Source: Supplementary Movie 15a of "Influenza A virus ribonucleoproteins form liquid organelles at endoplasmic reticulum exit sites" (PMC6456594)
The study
The authors film fluorescently tagged viral ribonucleoproteins (vRNPs, the packaged viral RNA segments) in living infected cells and ask what physical properties the cytosolic puncta containing them, called viral inclusions, have. One test is 5% 1,6-hexanediol, an alcohol used to tell liquid-like from solid-like condensates.

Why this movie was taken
It belongs to the hexanediol experiment in human A549 cells infected with PR8 virus encoding PA-GFP, a GFP-tagged viral polymerase subunit (shown in white). Filming was about 10-16 h after infection. By analogy with the paired movies, part a should be the same kind of cell before hexanediol is added and part b after; the exact description of 15a was not available, so the treatment state is unsure. Single confocal channel, one cell, one panel. The printed clock runs 00:00 to 05:00 (minutes:seconds), 151 frames, about 2 s apart. Scale bar 10 µm. A white box in later frames marks a selected area.

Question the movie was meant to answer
How do the PA-GFP puncta look and behave over these five minutes, as a comparison for the hexanediol recording?

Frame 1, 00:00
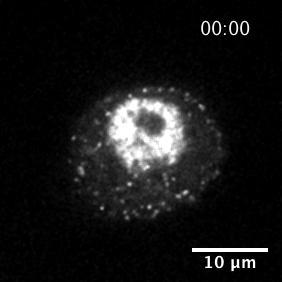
This infected lung epithelial cell is making influenza polymerase and packaging viral RNA, with PA-GFP marking both free polymerase and the polymerase carried on vRNPs. From other work, PA enters the nucleus with PB1, joins PB2 and copies viral RNA there. Finished vRNPs leave through CRM1 with M1 and NEP, then bind Rab11 on recycling-endosome membranes. They gather near ER exit sites into inclusions, described as condensates that hold many such membranes inside [PMC10695400], where the eight segments are thought to meet before budding.

Here the nucleus, about 10 µm across, holds most of the PA-GFP. The polymerase fills the nucleoplasm unevenly and is largely kept out of an oval region about 4 by 3 µm, probably a nucleolus. The cytoplasm contains a weak diffuse signal and dozens of separate puncta, many near the cell edge, so export has probably begun. Most puncta are small and round, near the resolution limit; a few are elongated or paired, which could mean fusion, fission or simple proximity, and one frame cannot say which.

Hexanediol weakens the hydrophobic contacts that hold many liquid condensates together, so liquid-like inclusions should shrink or dissolve while solid ones persist. Distinct puncta fit an untreated cell, but cannot prove it, since resistant inclusions would also remain. Their motion and exchange over five minutes provide the baseline.

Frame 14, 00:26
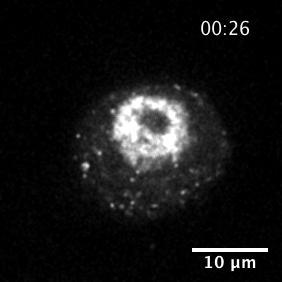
The viral inclusions remain mobile, and their arrangement changes within seconds, as expected for vRNPs carried on Rab11 membranes along microtubules or jostled in the cytoplasm. The clearest case is the large inclusion near the cell edge beside the nucleus: elongated at first (about 1.3 by 0.7 µm), it broadens by 00:18 and is nearly round, about 1 µm across, by 00:26. Its total PA-GFP signal also rises by about 40%, while the nuclear signal falls slightly. Rounding under surface tension would change its shape but not add signal, so the inclusion probably also gained vRNP-bearing material or came better into the optical section; vesicles repacking could round it too. I cannot see a clear fusion.

The pair on the opposite side of the lower cytoplasm joins into one elongated body around 00:08, then looks like two again at 00:12, so that contact was not a lasting merger. Fewer puncta line the edge above the nucleus at the end, probably because inclusions moved or the focal plane shifted.

Polymerase still fills the nucleus and avoids the probable nucleolus. Inclusions have not dissolved cell-wide, which fits an untreated cell without proving it.

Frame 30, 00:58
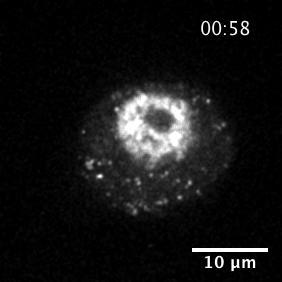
The large viral inclusion near the cell edge does not stay a settled round drop, but it spreads rather than losing much of its contents. It keeps its place relative to the nucleus and remains compact until about 00:42, turns angular by 00:48, and by 00:58 is lobed. Its peak PA-GFP brightness falls by roughly a quarter from about 00:36, yet its total signal falls only about 10%, so most of its material stays within a broader outline. Small puncta appear between it and the nucleus from 00:46, and a very bright one sits beside it at the end. A little material may be leaving, or vRNP-carrying vesicles may be arriving; a punctum was already near that bright spot at 00:52, so it could have gained material or come into focus. The earlier roundness was therefore temporary, as expected if Rab11 traffic or neighbours keep deforming a soft, membrane-containing condensate, or if vesicles in the cluster are repacking.

Smaller inclusions keep rearranging, gathering briefly at the lower edge around 00:52, without any clear lasting fusion. Nuclear polymerase is essentially unchanged, and inclusions persist across the cytoplasm, so there is still no sign of general dissolution.

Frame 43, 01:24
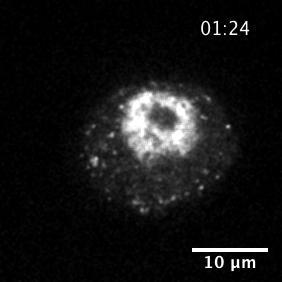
The large inclusion near the cell edge is neither coming apart nor relaxing into a drop. It stays about 1 µm across but keeps changing outline, lobed at 01:02, compact and angular at 01:12, and still irregular at 01:24, while its total PA-GFP signal stays level or rises slightly. A simple low-viscosity droplet left alone should round up within this time. From other work, however, inclusions are condensates packed with Rab11 vesicles near the ER [PMC10695400], so the material could be liquid-like and still be held out of shape by membranes and motors; this movie cannot separate that from a looser vesicle cluster. The bright neighbouring punctum is still distinct at 01:02, fades at 01:04 and is lost by 01:06, with no visible merger.

Small inclusions turn over faster. Those just below the nucleus dwindle to two bright ones at 01:16, then an elongated body at 01:20, and that region is nearly empty by 01:24, while others appear beside the nucleus and along the lower margin. Transport or movement through the optical section could explain this; local dissolution is not excluded, but inclusions persist elsewhere. Nuclear polymerase keeps its pattern.

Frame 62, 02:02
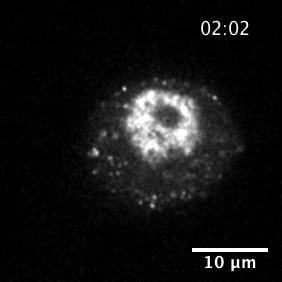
The large inclusion near the cell edge loosens abruptly and then gathers again. It flattens by 01:36, and between 01:32 and 01:42 about 60% of the PA-GFP signal at its site is lost. By 01:44 it is spread into several small or elongated bodies, and at 01:50 these lie beside a chain of puncta reaching toward the nucleus. By 01:56 a compact body is back, and at 02:02 it is brighter and visibly lobed, with about its former signal by 02:04. An inclusion at the cell edge nearer the nucleus stays bright throughout the dimming, so a focus change of the whole cell is unlikely. Its contents may have been pulled apart and regathered by Rab11 traffic, or the inclusion itself may have moved out of the optical section. A very bright punctum appears about 4 µm away at 01:42, just as the inclusion dims, and moves off toward the nucleus; it could be a detached part, but its origin was not followed.

Other inclusions differ in persistence. The one at the cell edge beside the nucleus keeps its place from about 01:30, perhaps tethered, whereas one just below the nucleus is bright by 01:48, still there at 01:58 and gone by 02:00. Such quick losses, with inclusions remaining elsewhere, suggest movement or focus rather than general dissolution. Nuclear polymerase is steady.

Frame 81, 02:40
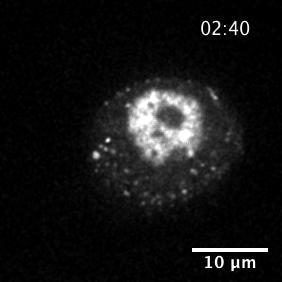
The large inclusion near the cell edge holds together for this whole interval, so the scattering seen around 01:44 is not a continuous process. It is angular at 02:08, smaller at 02:28, elongated at 02:34, then compact and nearly round at 02:40. Tightening fits either a soft condensate relaxing or vesicles repacking, and its earlier round phase did not last. A bright punctum appears toward the nucleus by 02:34, with smaller ones between it and the inclusion at 02:40; whether they are leaving or arriving cannot be read.

At the lower margin, separate puncta gather into one bright, lobed body at 02:08, but it is gone by 02:14, having dispersed or left focus, so this was not a demonstrated fusion. Along the cell edge beyond the nucleus, a bright punctum and a dimmer neighbour join briefly: they form one elongated body at 02:30 to 02:32, are separate at 02:36, and at 02:40 make a streak nearly 2 µm long. The bright punctum hardly moves from 02:34 to 02:40, so the streak is more likely a passing contact or a membrane link between two vRNP-bearing bodies than a carrier blurred by fast motion.

Inclusions and nuclear polymerase persist, with no general dissolution.

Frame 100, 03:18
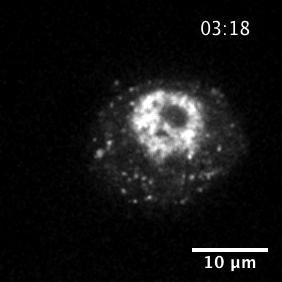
The large inclusion near the cell edge and its neighbour toward the nucleus come into close contact without fusing, which suggests that proximity alone is not enough for them to coalesce. They are about 2.3 µm apart, centre to centre, at 02:42 and only 1.2 to 1.5 µm apart around 02:58 to 03:08, when PA-GFP signal bridges the gap but two bodies remain distinct; by 03:18 they are again about 2 µm apart. The inclusion loosens into lobes from 02:46, is an irregular group of small bodies by 03:06, and is compact but dimmer at 03:18. The neighbour stretches at 02:46, tightens into a bright body by 03:00, then stretches and fades at 03:14 before a compact punctum returns. Material could have passed across the bridge, but no transfer was followed. This contact and release would suit vesicles clustering reversibly, and also soft condensates held apart by membrane traffic.

Along the far cell edge, the streak shortens at 02:42 and is a compact punctum at the same place by 02:44 to 02:46, so its brighter end did not travel. At 03:18 puncta form a line about 3 µm long in the lower cytoplasm beyond the nucleus, perhaps marking vRNP vesicles along a microtubule.

A bright body at the lower nuclear margin persists throughout; it could be a nuclear lobe or an inclusion against the envelope. Puncta remain numerous, so there is still no general dissolution.

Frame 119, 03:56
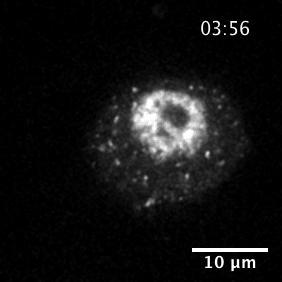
The large inclusion near the cell edge loosens, tightens and then dims again. It is lobed at 03:24, more diffuse at 03:28 to 03:34 but still recognisable, with about a quarter less PA-GFP signal at 03:28, and compact again by 03:36 to 03:44. It then flattens, and between 03:52 and 03:56 the signal at its site drops by roughly 40% as it separates into dim pieces. A neighbour toward the nucleus brightens as this happens, so material may have shifted between them, though neither transfer nor movement out of the optical section was followed. The first loosening was reversible; whether the second is cannot be told yet.

At the lower margin, several puncta at 03:36 give way to a bright, lobed body at 03:44 and an elongated, very bright one at 03:50, with smaller puncta trailing along the cell edge. It dims by 03:56 but stays there. Vesicles probably gathered along a cortical track, but fusion is not shown. The 3 µm line of puncta is gone by 03:24, so it was a passing alignment.

The bright body at the lower nuclear margin fades after 03:24 and is no longer distinct by 03:44, while a separate bright punctum lies just outside the nucleus from 03:48. It is not the same structure as the bright patch inside the nucleus beside the probable nucleolus, which keeps its place. Fading or movement suits an inclusion against the envelope or a nuclear lobe leaving focus. Inclusions still show no general dissolution.

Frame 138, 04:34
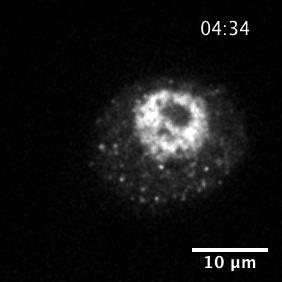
The viral inclusions keep forming and losing close contacts without building larger bodies. The large inclusion near the cell edge is still scattered at 04:08, and only faint material remains at its site until 04:32. A compact, very bright body appears by 04:16, about 1.6 µm nearer the nucleus, lengthens slightly by 04:22 and is small and round by 04:28. The faint material and this body are visible together, so the bright body is a neighbour rather than the whole inclusion regathered; it may have taken in material from it. The neighbour dims from 04:30, and at 04:34 a punctum brightens at the inclusion's old site, so the two puncta nearly 2 µm apart need not have come from one splitting.

In the lower cytoplasm, elongated bodies at 04:16 and 04:22 lie along a line and resolve into separate puncta by 04:28. That suggests vRNP-bearing bodies strung together, perhaps on a microtubule, rather than fused into one. A punctum just below the nucleus holds its place from 04:22, perhaps tethered. The elongated body at the lower margin leaves its site by 04:02.

Fewer puncta flank the nucleus at 04:28 and 04:34, but more are present between those times, so this is moment-to-moment variation. The probable nucleolus keeps its size and the bright patch inside the nucleus its place, giving no sign of a large focal shift. Puncta persist below the nucleus, against general dissolution.

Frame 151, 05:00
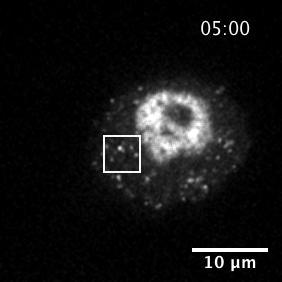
The viral inclusions end the five minutes still exchanging neighbours without building larger bodies. Near the cell edge, the outer of the two puncta brightens and lengthens by 04:42, then fades to near background by 04:50, while the inner one brightens from 04:40 and stays compact to the end, varying from moment to moment. At 05:00 several small puncta surround it inside the boxed area; its slight dimming is within that variation, so it does not show loss of material. In the lower cytoplasm, stacked puncta at 04:48 become a lobed body at 04:52 and separate again by 04:56. A second cluster opens into distinct puncta at the same time, again favouring reversible gathering over lasting fusion.

The punctum below the nucleus is lost by 04:56, so any tethering was temporary. The nearby nuclear margin also becomes more pointed, through deformation or a focal shift.

Puncta are again plentiful beside the nucleus, so their scarcity at 04:34 was not lasting loss, and their number across the section stays within its usual range. This persistence fits an untreated baseline. In the paired recording, Movie 15b, what appears to be the same cell loses about half of its brighter puncta within two minutes, which makes hexanediol-resistant inclusions an unlikely reason for the persistence here. Against such turnover, only a sustained, cell-wide fall would indicate dissolution.

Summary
This infected A549 cell makes viral polymerase, and PA-GFP marks both the free protein and the vRNP-bound form. From other work, vRNPs are assembled in the nucleus, exported, and carried on Rab11 membranes into inclusions near ER exit sites, where the genome segments are thought to meet. Export and transport were not followed directly here.

Throughout, PA-GFP filled the nucleus unevenly and was largely kept out of a probable nucleolus, while many small inclusions occupied the cytoplasm. Nuclear signal fell slowly, by roughly 15%, probably through bleaching or focus. The large inclusion near the cell edge rounded and gained about 40% in signal by 00:26, and became lobed but lost little at 00:58. About 60% of the signal at its site went between 01:32 and 01:42, and it was compact again by 01:56. It was nearly round at 02:40, made bridged contact with a neighbour around 02:58 to 03:08 without fusing, loosened and tightened between 03:24 and 03:44, and was faint from 03:56. A punctum brightened at its old site at 04:34, but its identity is uncertain. Smaller inclusions met and parted within seconds. No lasting fusion was shown, inclusions did not visibly coarsen, and puncta were still plentiful at 05:00.

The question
Largely yes. The puncta are mostly small and round, from the resolution limit to about 1 µm, with some lobed or elongated. They move, cluster and separate within seconds, and they persist cell-wide, as 00:00, 02:40, 03:56 and 05:00 show; about 60 to 70 can be counted in this optical section throughout, with no downward trend after the first seconds. The large inclusion is lobed at 00:58, compact at 02:40 and loose at 03:56, so shape change or the loss of one inclusion is not by itself a hexanediol effect.

In Movie 15b a cell with matching nuclear pattern and outline begins with a similar scatter of puncta, then loses about half of the brighter ones in two minutes and two thirds in three, while it changes shape. That makes 15a very probably the same cell before hexanediol, as the paired movies suggest, and a usable baseline. Alone it does not show liquid or solid properties. From other work, inclusions are condensates containing Rab11 membranes that fuse and divide [PMC10695400], so reversible vesicle clustering and liquid-like behaviour need not be alternatives.

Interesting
Inclusions gather repeatedly without growing (near 01:44 to 02:40 and 03:24 to 03:44). Traffic may counteract coalescence, keeping vRNPs able to exchange partners. In the study's nocodazole recording (Movie 5, another cell), the PA-GFP inclusions kept nearly the same places for five minutes, so microtubules probably drive much of the shuffling. I am moderately sure of the reversibility and less sure of the cause. Fast volumetric imaging of PA-GFP with Rab11, with and without Rab11 depletion, would test it.

A bright nuclear patch beside the probable nucleolus keeps its place through the movie. It could be a site of viral RNA synthesis or vRNP assembly, or simply stored polymerase. I am confident that it persists and unsure of its function. It is distinct from the body at the lower nuclear margin, which faded after 03:24. Labelling nascent viral RNA, NP and a nucleolar marker, with FRAP of the patch, could distinguish these.

A streak nearly 2 µm long lies along the cell edge at 02:40 and is a compact punctum at the same place by 02:46. The punctum hardly moved, and a dimmer neighbour had joined and left it at 02:30 to 02:36. The streak may be a brief contact or a Rab11 tubule linking the two; my confidence in which is low. Faster imaging with Rab11 and membrane markers would tell them apart.

